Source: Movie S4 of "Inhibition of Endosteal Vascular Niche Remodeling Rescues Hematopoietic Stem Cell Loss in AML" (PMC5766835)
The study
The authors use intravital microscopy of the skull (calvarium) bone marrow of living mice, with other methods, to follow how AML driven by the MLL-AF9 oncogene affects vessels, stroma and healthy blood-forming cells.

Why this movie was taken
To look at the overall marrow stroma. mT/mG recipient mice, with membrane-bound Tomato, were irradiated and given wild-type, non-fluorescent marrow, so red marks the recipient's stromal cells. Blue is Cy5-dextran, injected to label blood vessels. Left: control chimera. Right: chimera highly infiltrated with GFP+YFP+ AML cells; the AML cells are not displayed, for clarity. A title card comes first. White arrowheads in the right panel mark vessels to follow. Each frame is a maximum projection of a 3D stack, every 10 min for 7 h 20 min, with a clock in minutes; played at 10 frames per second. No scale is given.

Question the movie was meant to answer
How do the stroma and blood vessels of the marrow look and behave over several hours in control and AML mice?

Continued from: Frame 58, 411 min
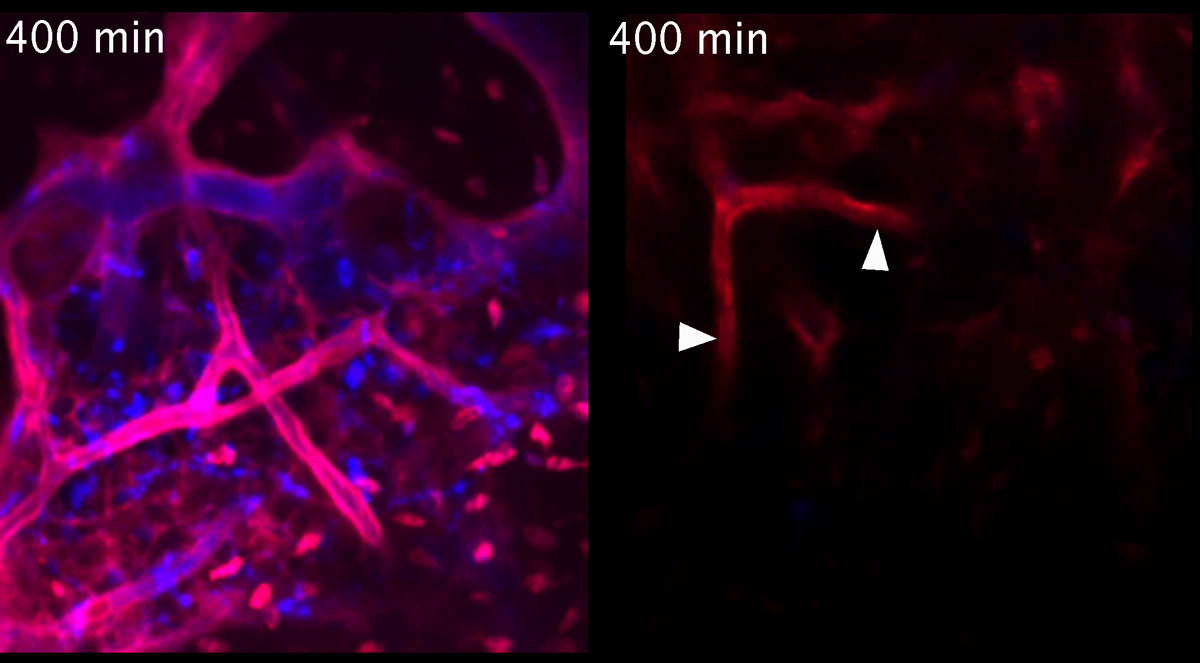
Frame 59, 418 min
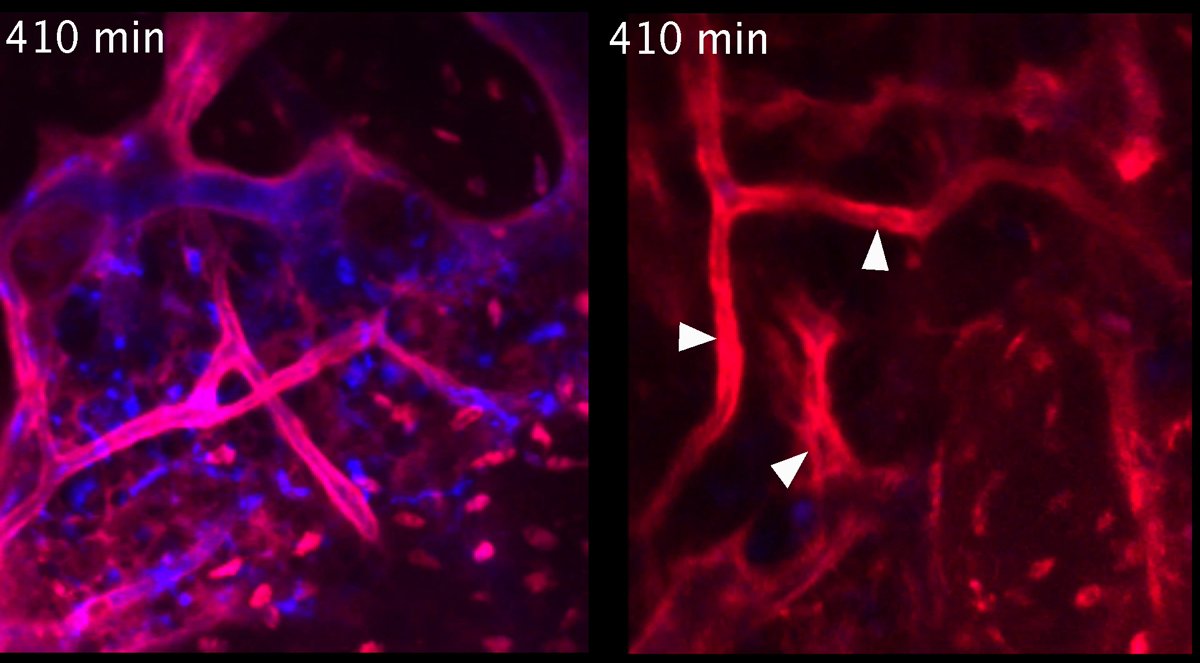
The leukemic scaffold was still there during the apparent fade: by 410 min Tomato returns throughout the tissue, far too fast for cells to rebuild vessels and membrane. The arteriole-like side branch regains its long far continuation, and the upright vessel again runs on downward, so their earlier blunt ends reflected lost depth or detection rather than vessel loss. Small oval cells, probably osteocytes in bone, reappear at their original positions.

The sinusoid does not recover its width with its neighbours. Its lower segment is only about two fifths as wide as at the start, and its stalk walls stand less than a third as far apart, which strengthens the case for real, lasting collapse. The two walls can still be told apart along the stalk and splay into strands with small gaps at the base, so the vessel is not clearly sealed. A faint strand beside the stalk may be the outer wall of the old side pocket, now lying closer in. Compression by hidden AML cells, lost perfusion and endothelial regression all remain possible.

The upright arteriole-like vessel also stays bowed toward the sinusoid, as if surrounding tissue had filled the space it gave up. The control's vessels and mesh hold steady, while only its dextran-bearing specks rearrange.

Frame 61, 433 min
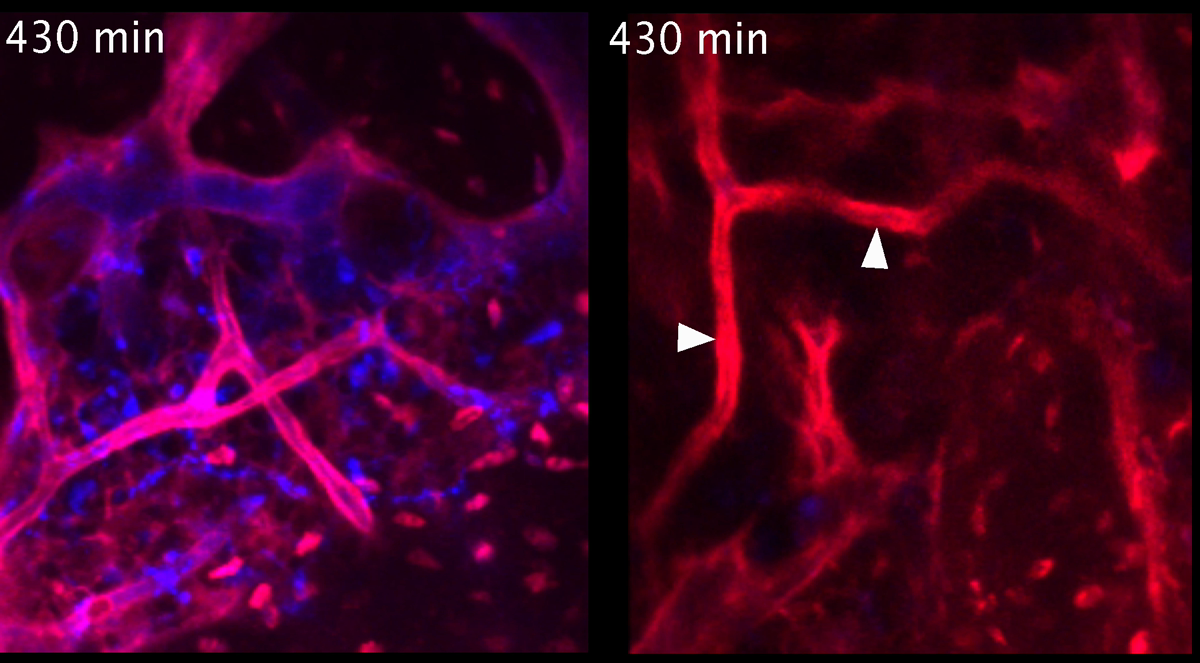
The leukemic sinusoid stays collapsed, with no sign of reopening or further loss over these 20 minutes. Its forked top and narrow stalk hold their form, while at the base two Tomato-lined strands still bound a small, elongated gap. That gap recurs in each frame, so the endothelium or its perivascular cover is probably folded around a residual space rather than sealed or gone. The faint strand alongside the stalk thins slightly, but the general Tomato haze drops too.

The neighbouring arteriole-like vessels keep their course and paired walls. They also carry almost no visible dextran, so tracer cannot show which leukemic vessels still carry blood.

In the control, the scaffold is unchanged and broad channels retain dextran. A beaded row of tracer-bearing specks near the bone-like area stays in place, while specks around it shift slightly. Some tracer-laden cells are therefore probably resident and others motile, although small depth shifts could also contribute.

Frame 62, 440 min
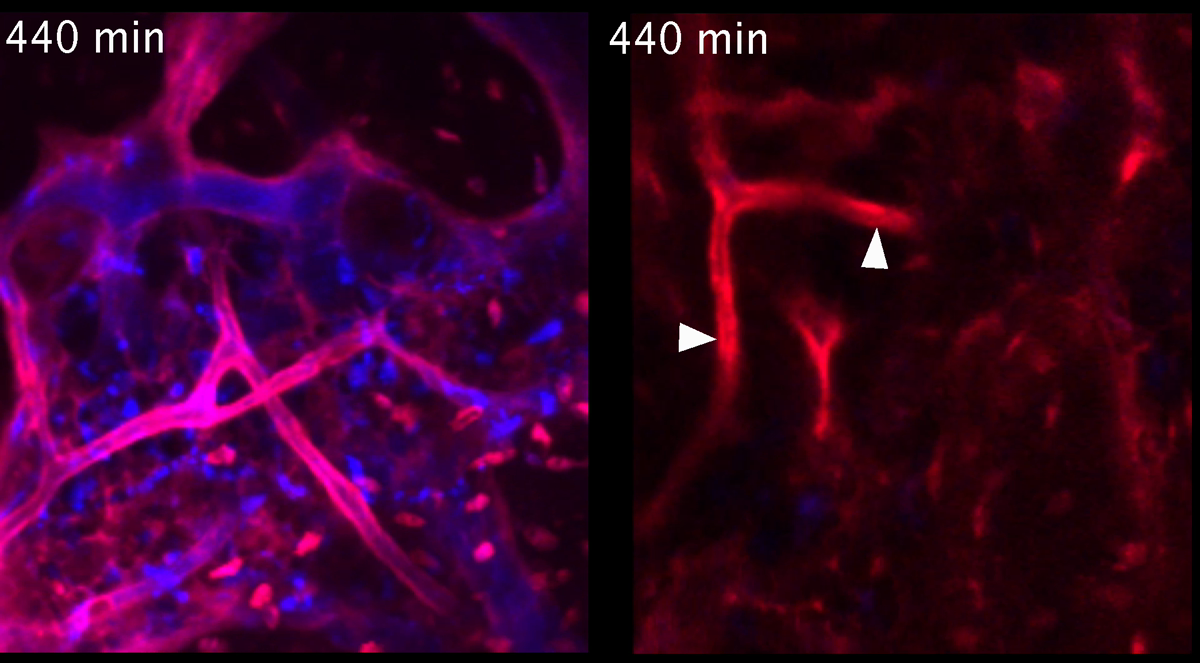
Neither marrow shows convincing remodelling in this last interval; both have probably shifted in depth. In the control, the long arteriole-like vessel runs on past its former end and a broad dextran-filled channel returns beside it, among the probable osteocytes. The same channel was visible at the start and again around 240–370 min, so it has been there throughout and still carries tracer.

In the leukemic marrow, the side branch again loses its far continuation, and the sinusoid's base fades along with the vessels beneath and across from it, so this is not evidence of vessel loss. The stalk again looks like one bright strand, as at 380 min, just 10 minutes after two walls were visible, so that appearance depends on depth and does not show closure.

Across the movie, the control scaffold stays stable. The marked leukemic arteriole-like segments persist, with the upright one bowing toward the neighbouring sinusoid, which shrinks from its arteriole-facing side to a forked remnant over hours. Selective sinusoid collapse remains the best reading, but its cause, whether AML crowding, lost flow or endothelial regression, is unresolved.

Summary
The marrow scaffold consists of vessels and stroma that feed blood-forming cells and gate their traffic. Membrane Tomato marks host endothelium, other stroma and probable osteocytes, while Cy5-dextran marks blood-filled lumens. In the control, arteriole-like vessels and reticular mesh kept their layout from 0 to 440 min, broad sinusoid-like channels retained dextran, and only tracer-bearing specks clearly rearranged.

The leukemic marrow started with perfused vessels but little visible mesh. Its dextran fell to about a fifth within 100 min and was nearly gone by 270 min, including in the arteriole-like vessels. The marked sinusoid narrowed gradually and from one side: the wall facing the upright arteriole-like vessel moved inward from the first hour, its side pocket shrank while holding tracer longer than the segment below, and its lower lumen lost about a third of its width between 130 and 210 min. By 410 min that lumen was about two fifths of its starting width, and a narrow, forked remnant persisted. The arteriole-like vessels kept their branching, although the upright one bowed toward the shrinking sinusoid. Their brief losses, as at 400 min, were probably depth or detection changes, because structures returned at 410 min. Hidden AML cells may have compressed the sinusoid, but lost flow or endothelial regression could also explain its collapse.

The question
The movie answers partly. Control stroma and vessels look stable over seven hours: 50, 270 and 440 min show the same network, apart from depth changes. The leukemic marrow combines persistent arteriole-like segments with a sinusoid that shrinks, seen most clearly between 50 and 270 min and confirmed at 410 min, when bone cells and vessels were again sharply visible in their original layout. Vascular change can therefore occur within hours in AML, and unevenly between vessels. Its sparse mesh suggests stromal loss or displacement, but that difference was already present at the start. One field per condition, depth drift, fading tracer and hidden AML cells prevent a firm answer about cause, generality, leakage or whether the lumen truly closed.

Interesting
1. Arteriole-like vessels outlast the sinusoid beside them, yet the nearest one is displaced toward it. Thicker walls and higher pressure may resist crowding, or sinusoidal endothelium may be more easily injured, while surrounding tissue fills the lost space. In AML xenografts, marrow vessels narrowed and sinusoid-type endothelial cells were lost while arteriole-type cells increased (PMC5598545). I am fairly confident of the contrast, but not of the cause. Deeper stacks showing AML cells, with arterial, sinusoidal and cell-death markers and fresh tracer, could separate compression from regression.

2. Leukemic vessels lose dextran much sooner than control vessels: a broad control channel lost only about a third by 130 min and then held steady or rose slightly. This could reflect faster clearance, a leaky circulation or poor local perfusion; dose, injection time, depth and detection could also differ. The difference is clear, its meaning uncertain. Matched doses, serial plasma sampling and repeated injections with flow tracking would test this.

3. Control dextran specks become fewer but coarser and brighter between 50 and 440 min, whereas few appear in the leukemic marrow. Phagocytes or endothelium may be concentrating tracer, and AML may deplete or displace such cells or simply limit tracer supply. I am moderately confident of uptake, but weakly of an AML effect. Macrophage reporters, lysosomal labelling and matched plasma tracer would help.

